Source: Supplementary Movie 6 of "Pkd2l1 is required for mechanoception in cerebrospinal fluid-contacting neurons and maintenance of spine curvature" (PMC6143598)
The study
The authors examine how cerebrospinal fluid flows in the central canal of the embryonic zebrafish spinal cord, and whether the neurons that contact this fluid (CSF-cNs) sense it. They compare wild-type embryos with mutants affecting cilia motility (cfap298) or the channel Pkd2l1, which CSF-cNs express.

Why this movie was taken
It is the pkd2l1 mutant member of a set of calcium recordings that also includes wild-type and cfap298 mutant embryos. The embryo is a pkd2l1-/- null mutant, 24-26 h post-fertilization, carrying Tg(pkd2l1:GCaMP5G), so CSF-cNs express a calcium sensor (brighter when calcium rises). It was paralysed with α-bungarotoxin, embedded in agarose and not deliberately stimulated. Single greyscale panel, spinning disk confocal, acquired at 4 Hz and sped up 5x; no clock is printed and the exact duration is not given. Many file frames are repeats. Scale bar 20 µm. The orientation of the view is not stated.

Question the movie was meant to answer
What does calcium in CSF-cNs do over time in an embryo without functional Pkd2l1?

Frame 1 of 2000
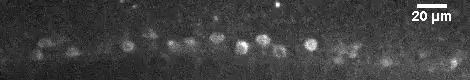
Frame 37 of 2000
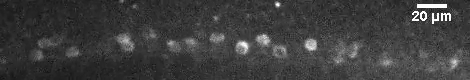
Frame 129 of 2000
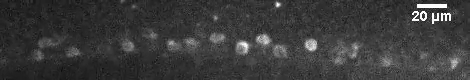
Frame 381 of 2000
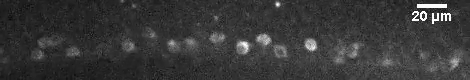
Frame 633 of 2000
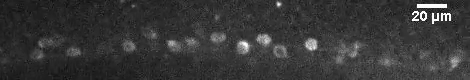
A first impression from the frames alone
A nearly invisible neuron produces the largest calcium transient without Pkd2l1, as a sustained plateau. Seen: the soma is almost at background in frame 1, bright in frames 37 and 58, faint by 115 and near background again by 129; it never visibly fires again. The touching soma does not follow. Known: functional Pkd2l1 is absent, and the paralysed muscle cannot move the cord. Inference: calcium enters or is released by another route, such as voltage-gated channels during prolonged depolarisation, or stores. The lingering bright phase fits a plateau or burst better than a single brief opening. Later work describes embryonic CSF-cN activity as abolished in this mutant, so a full-size event is a notable exception. It also comes from the row not expected to be the most active. Because it falls at the very start of the recording and is not repeated, a response to the onset of laser illumination is an alternative to spontaneous firing.

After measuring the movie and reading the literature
One faint cell flares once without Pkd2l1 channel
In one zebrafish embryo lacking the Pkd2l1 channel, 1 of 20 measured cells, almost invisible at rest, suddenly lights up with calcium, stays bright for some seconds, fades and does not do it again; what kind of cell it is and how the calcium gets in are untested.

What could not be tested comes first: the files hold one mutant embryo, no cell-type marker, no drug and no pre-illumination record. Cell identity, calcium source, light response and recurrence are all open.

Neurons lining the embryonic spinal canal normally flicker with calcium, and the source paper shows that this flicker in ventral cells nearly disappears without the channel Pkd2l1. The first reader noticed one almost invisible cell flaring early in the mutant movie. That is correct for 1 of 20 measured regions. The cell, flat at 8.5 grey levels above background, jumps by 56 within one kept step, holds a plateau and is back at rest by about frame 130; half-width is 72 file frames. It neither moves nor changes width and does not fire again. If each file frame is one 4 Hz image, it lasts about 18 s; that clock is inferred.

It is the largest event in this embryo but not the only one. With one rule for all movies, 4 of 20 mutant regions are active, against 14 of 21 in wild type and 1 of 20 in the cfap298 mutant. In the lower row the counts are 3 of 13, 13 of 13 and 1 of 12, in line with the paper. In the upper row, where this cell sits, they are 1 of 7, 1 of 8 and 0 of 8. The wild-type one is also a single abrupt flare, about six times rest, in an otherwise flat cell. It is much shorter (20 versus 72 file frames), and dim lower-row wild-type cells reach similar ratios, so relative size alone says little.

Pkd2l1 is absent in this null mutant (Fig. 3b,e,f), so another calcium route is inferred; voltage-gated entry and store release cannot be separated. 'Notable exception' is too strong: the paper says 'nearly all' and speaks of ventral cells, and a later study in the same line reports sparse dorsal transients that persist without the Reissner fibre. What is left as new is one long event in one unidentified cell without Pkd2l1.

One feature was missed. Faint patches 9-14 um away on three sides follow the soma at zero lag; none of three other, smaller events shows them. With the low resting signal, this raises the chance of a weakly labelled cell with processes, perhaps a progenitor, though blur from a deeper cell is possible.

Light onset is not excluded: this is the only early event in the mutant, no cfap298 region shows one, and wild type is too active to tell.

Counting upper-row flares in the authors' 12 mutants, with a dorsal marker and varied pre-illumination, would decide.

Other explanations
1. Not a CSF-cN (progenitor or radial cell, other neuron, mis-expressing cell with processes), about 35%, overlapping the above. For: rest signal only 8.5 levels above background; synchronous patches in three directions, absent in 0 of 3 other events tested = none showed them. PMC4786674 notes a transient dorsal pkd2l1-expressing population; PMC4815022 cites glycine-driven calcium transients in spinal progenitors. Against: size and position fit the row; patches may be scatter from a deeper cell or compression residue.
2. Light-onset response, about 15%. For: starts about 24 file frames after the file starts, and the only early event in the mutant is this one. Against: 1 of 20 mutant and 0 of 20 cfap298 regions have an event in the first 130 file frames; wild type has 10 of 21, but those are continuously active lower-row cells, so wild type does not inform on this. Whether file start is laser onset is unknown. Not tested.
3. Dying or damaged cell, about 7%. Against: full return to baseline and no later change for about 1870 file frames.
4. Movement, focus, debris or display artefact, under 3%. Against: fixed centroid, stable neighbours.
5. Residual Pkd2l1 function, about 3%. Against: null allele, no protein on immunostaining, essentially no channel openings in 3 cells (Fig. 3b,e,f).

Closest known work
Nearest opened: PMC7591253 (passages). Same line and imaging at about 30 hpf; sparse spontaneous dorso-lateral CSF-cN transients persist without the Reissner fibre. Same: rare upper-row events surviving loss of the main ventral drive. Differs: Pkd2l1 present; the pkd2l1 mutant is cited there as having activity 'abolished', and no imaging of it appears in the passages read. Left as new: one large, long event in one unidentified dim cell without Pkd2l1.
PMC6143598 (source, opened): near-abolition in ventral cells with small residual bumps; dorsal cells not reported.
PMC4786674 (opened): larval dorsal CSF-cN bending responses lost in pkd2l1 mutants; mentions a transient dorsal pkd2l1 population in embryos.
PMC4815022 (opened): cites spontaneous glycine-induced calcium transients in zebrafish spinal progenitors; no CSF-cNs.
PMC4043876 (opened): calcium spiking and calcium channels in cultured embryonic Xenopus neurons.
PMC10073078 (opened): repeats 'nearly abolished'.
PMC4018565, PMC10617989, PMC12356878, PMC13623376: search results only, not opened.

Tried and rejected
Focus or movement artefact: rejected. Timing the rise from skipped frames: not possible, view_frames returns only every 4th frame; the rise takes at most 4 file frames. Events clustering at light onset: 1/20 mutant, 0/20 cfap298; wild type uninformative. Spread from soma to patches: no measurable lag. General optical halo: not seen for 3 other, smaller events; depth-specific blur not excluded. Long plateau as a repeatable type: not found in the other two movies. Searches found no report of plateau events in pkd2l1 mutant CSF-cNs. One script stopped with an array-shape error after drawing its pictures; the measurement was redone in a check. In the first version I gave 19 measured somata besides loose wording; the count is 20 regions including this one.

